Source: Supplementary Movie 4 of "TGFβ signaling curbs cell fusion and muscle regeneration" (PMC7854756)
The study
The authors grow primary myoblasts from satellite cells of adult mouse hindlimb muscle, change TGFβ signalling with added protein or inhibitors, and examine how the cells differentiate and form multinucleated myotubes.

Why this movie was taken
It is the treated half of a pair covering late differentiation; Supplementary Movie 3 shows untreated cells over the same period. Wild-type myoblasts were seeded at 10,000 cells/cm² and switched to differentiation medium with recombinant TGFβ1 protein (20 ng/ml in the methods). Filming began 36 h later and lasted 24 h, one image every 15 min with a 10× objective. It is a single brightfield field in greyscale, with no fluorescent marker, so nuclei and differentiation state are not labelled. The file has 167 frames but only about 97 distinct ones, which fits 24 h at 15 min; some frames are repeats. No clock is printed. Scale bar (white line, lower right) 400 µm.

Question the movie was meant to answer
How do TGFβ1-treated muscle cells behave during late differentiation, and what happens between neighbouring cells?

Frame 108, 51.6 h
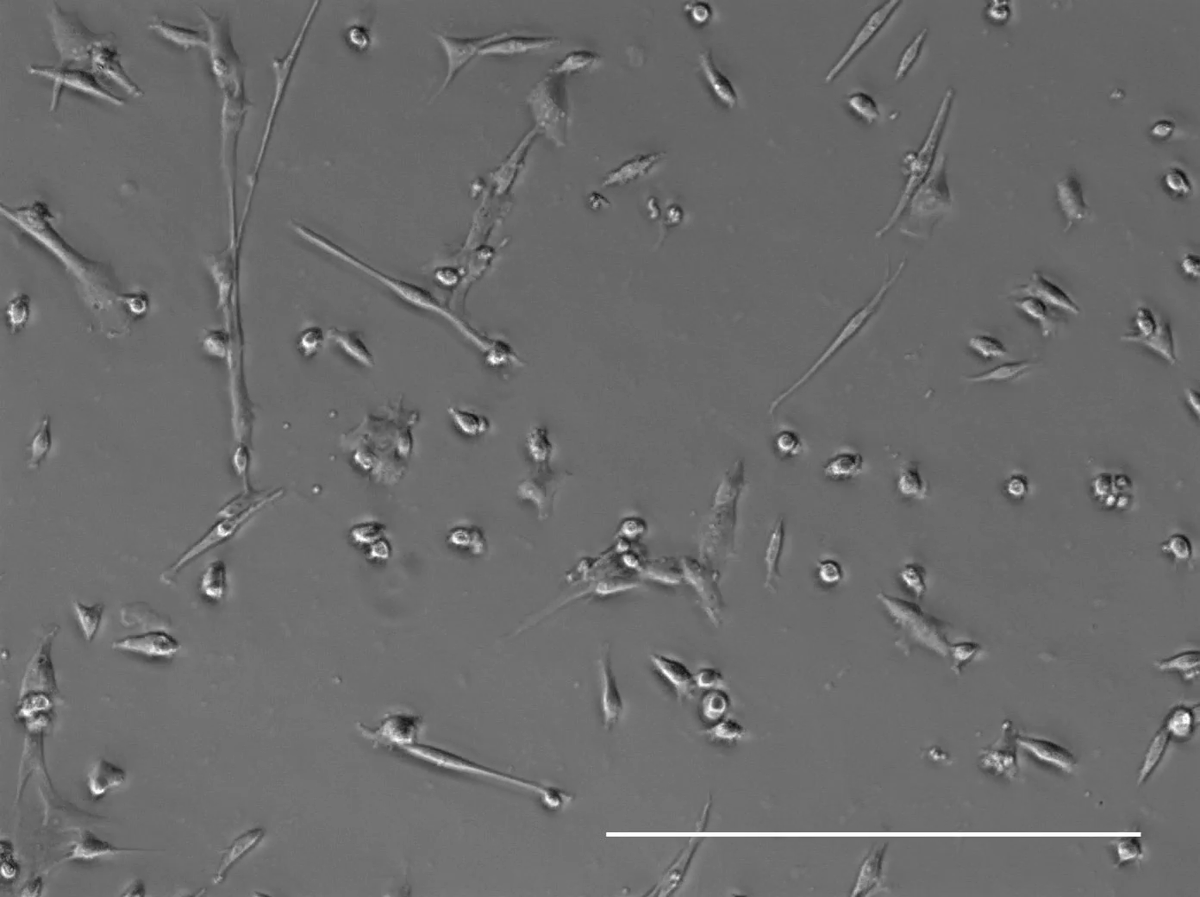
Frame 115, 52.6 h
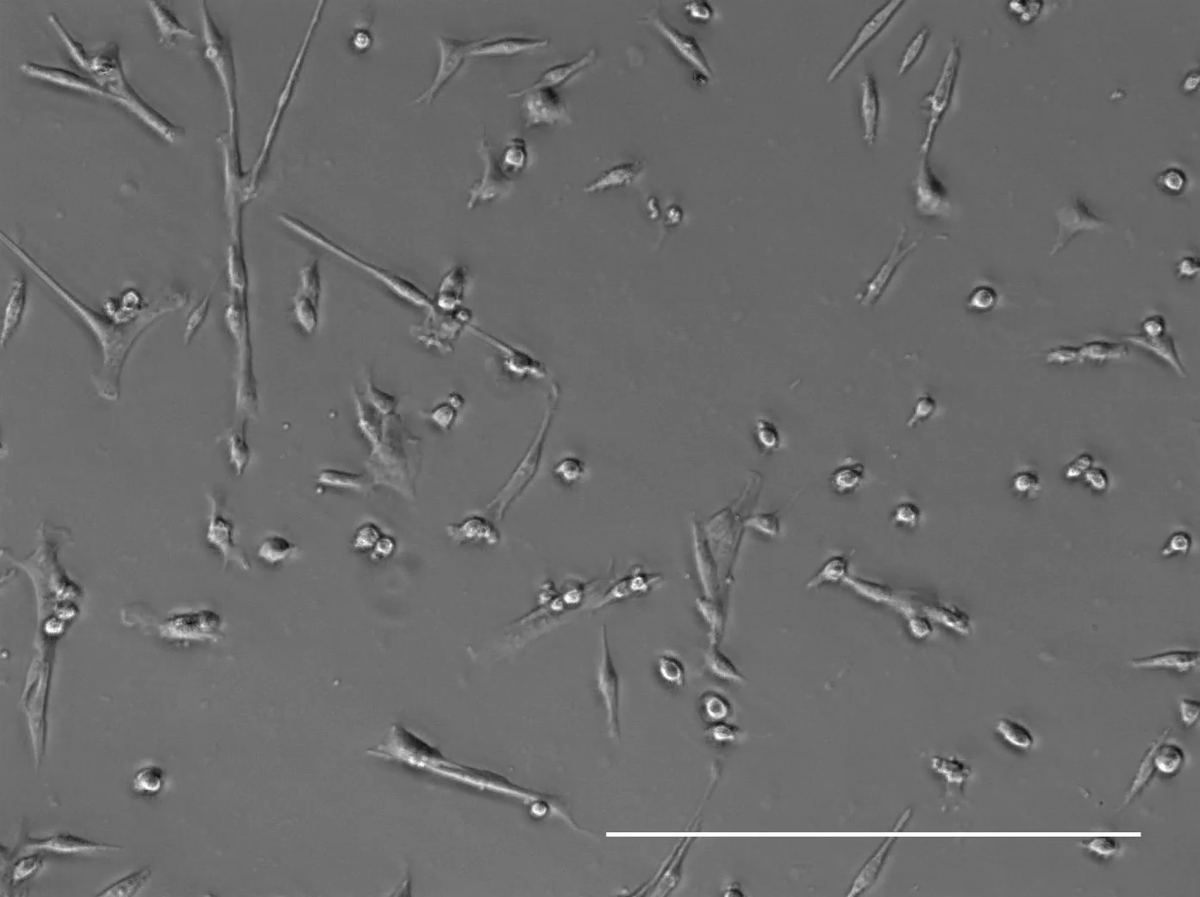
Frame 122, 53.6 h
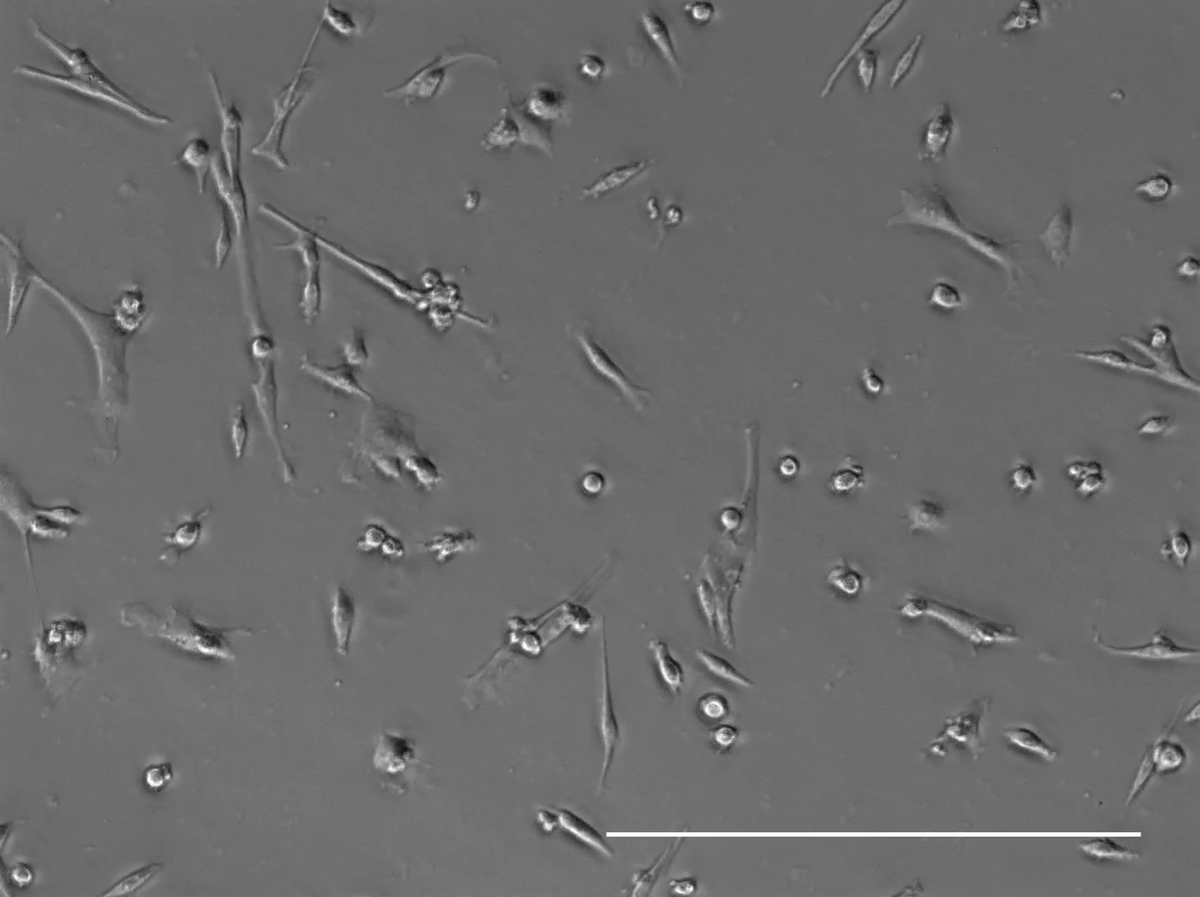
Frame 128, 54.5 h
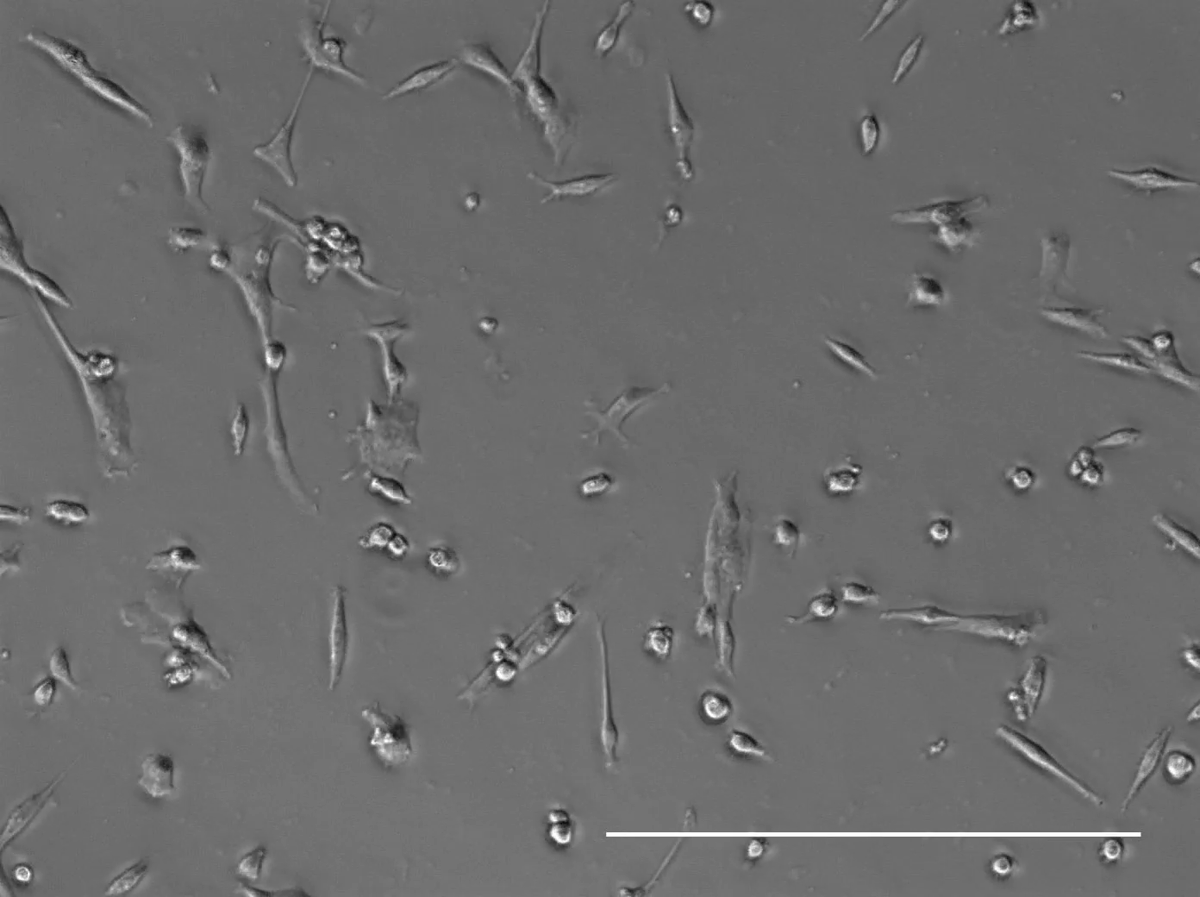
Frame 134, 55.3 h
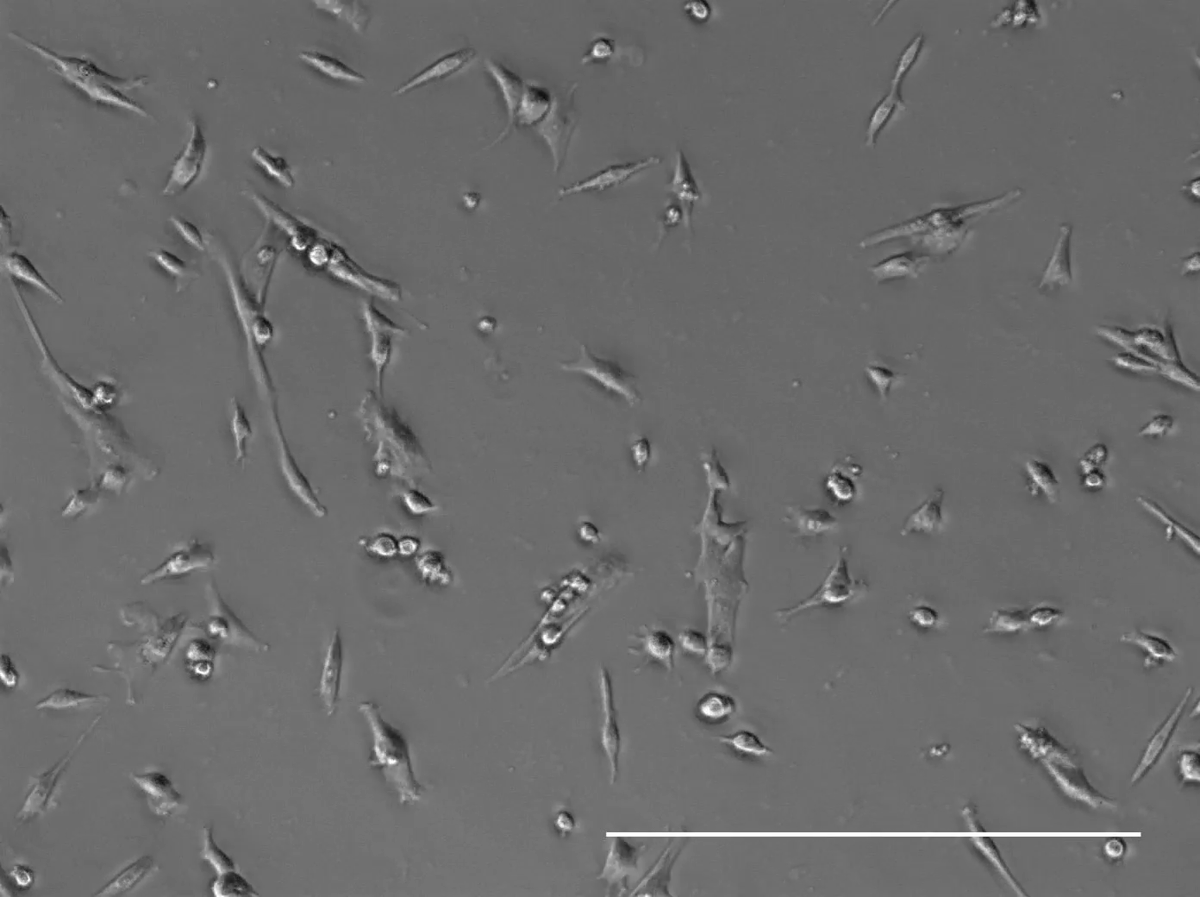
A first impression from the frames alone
Round cells stay attached to one long cell for about 7 h, shifting from its tip to its flank. Seen: a round cell sits at the tip of the left-edge long cell by 50-51 h. The long cell then spreads past it (51.6-53.6 h), and one or more round cells remain on its side as it changes shape, through to 58.5 h. This contrasts with the notes' main pattern of contacts lasting an hour or two. Inference: adhesion between a round cell and a long one may be much more durable than between two spindles, so the failure is not simply weak adhesion everywhere. The round cells stay distinct throughout, making this a natural case of long apposition without visible merger. Occasional replacement of the round cells cannot be excluded.

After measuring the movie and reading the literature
Round cells stay hours on one muscle cell
At one site in a TGFβ1-treated mouse muscle culture, at least one round cell lies against a long cell for about 7.5 hours without visibly merging, but other cells join the group and the untreated movie contains two similar long contacts.

The main test this finding needs, contact lifetimes by pair type with and without TGFβ1, could not be done: my automated version scored 90-95% of blobs as attached and visible gaps as contact. What follows rests on one site inspected by eye in every distinct image, and on a few sampled comparisons.

The first reader saw round cells staying on a long muscle cell at the left edge for about seven hours, moving from its tip to its side. That outline holds. Images are 15 minutes apart. One round cell sits near the tip early, with visible gaps as late as frame 104. From frame 106 to 159, at least one round cell lies against the long cell in 32 of 32 images, about 7.5 hours. The shift to the flank arises mainly because the long cell spreads and forks past round cells that hardly move. Later the group moves about 77 µm net, apparently with the long cell. The long cell was not tracked, and the round cell also moved before steady contact, so carriage is an impression.

It is not a fixed pair. A second cell joins at frames 110-113, another arrives at 132-135, and round profiles vary from one to three. Continuous occupation of the site is seen; residence of one cell throughout is only likely. Shape changes suggest living cells. Brightfield cannot show whether one member fused.

The inference that round-long contact is specially durable is not established. In the same movie a doublet of round cells persists for about 10.8 hours, latterly with no long cell, and a round group stays on another spread cell for about 6.5 hours. The untreated movie contains two comparable contacts of about 10 hours in sampled frames. Long apposition is therefore not confined to TGFβ1 treatment, though its frequency was not compared.

The weaker conclusion, that fusion failure is not simply loss of contact, is already the paper's. Fig. 4 reports unchanged contact frequency with fewer fusions, and Supplementary Fig. 7b shows TGFβ1-treated cells over 400 minutes, captioned as interaction without fusion. Contact duration by pair type is not plotted in what I read, and the searches surfaced no paper reporting it, most seen only as abstracts. What is left as new is small: the tip-to-flank shift and the changing group at one site. Two-colour cells and lifetimes by pair type in both conditions would settle the rest.

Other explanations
(1) Serial replacement, the site merely looking occupied (about 20%). For: arrivals at 110-111 and 132-135; profile counts change. Against: one blob can be followed by hand-guided tracking through all images with steps <=33 px. Joining is seen; a clear departure is not.
(2) Dying or dead cells stuck to the long cell (about 8%). For: small, bright, round; the similar control cells change little over 10 h. Against: shape changes and protrusions at the focal site, although their ownership is not certain. No death marker.
(3) Passive overlap or crowding (about 4%). For: crowded field; no measured coupling to the long cell. Against: every image over 7.5 h while the group moved about 77 µm net.
(4) TGFβ1-specific strengthening of adhesion (about 3%). For: the site is in a treated movie. Against: 2 contacts at least as long in the untreated movie. Rates were not compared.
(5) Undetected fusion of one member (about 15%, may co-exist with any of these). For: fewer profiles at 130-139. Against: more profiles later, though these could be new arrivals. Brightfield cannot decide.

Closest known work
Nearest: PMC7854756, the source paper (opened). Same: TGFβ1-treated myoblasts touch without fusing, with a 400 min example in Supp. Fig. 7b. Left as new: only the tip-to-flank shift and changing membership at 1 site, and a hand-measured duration.
PMC12904705 (opened): PDGFRβ activation leaves myocytes rounded and poorly interactive; TGFβ inhibition restores spreading and contacts. Differs: less contact, not lasting contact.
PMC8693863 (opened): live imaging of myoblast-to-myotube fusion at a single protrusion. Differs: successful fusion.
PMC3834319 (opened): c-MET mutant myoblasts, migration time-lapse and fusion defect. No contact lifetime in the passages read.
PMC12897927 (abstract only): apoptotic cells and phagocytic receptors in fusing myoblasts; lead for rival 2.
PMC4728358 (abstract only): cadherin interference blocks C2C12 fusion; lead only.

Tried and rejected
Automated gap from round blob to long cell: failed. It gave 0 in every image, including 94 and 104 where a gap is visible, because the mask takes in the halo. In a check the guide points were also wrong and the tracker followed the wrong cell.
Automated attachment lifetimes in both late movies: failed. Attached fraction 0.90 treated and 0.95 control because ridges of elongated cells and halos count. Taken at face value it gave attached runs >=7 h of 10 of 222 treated and 7 of 52 control, no sign of longer contacts under TGFβ1, and free blobs slower than attached ones in the treated movie (2.0 against 6.7 px); none of this is relied on.
TGFβ1-specific durability: not supported.
Durability special to round-long pairs: not supported.
Corrected from my first draft: the round group on the second spread cell lasts about 6.5 h, not 11 h; the round-round doublet about 10.8 h, not 12 h.
Not tested: spindle-spindle lifetimes, the notes' 'hour or two' figure, motion of the long cell.

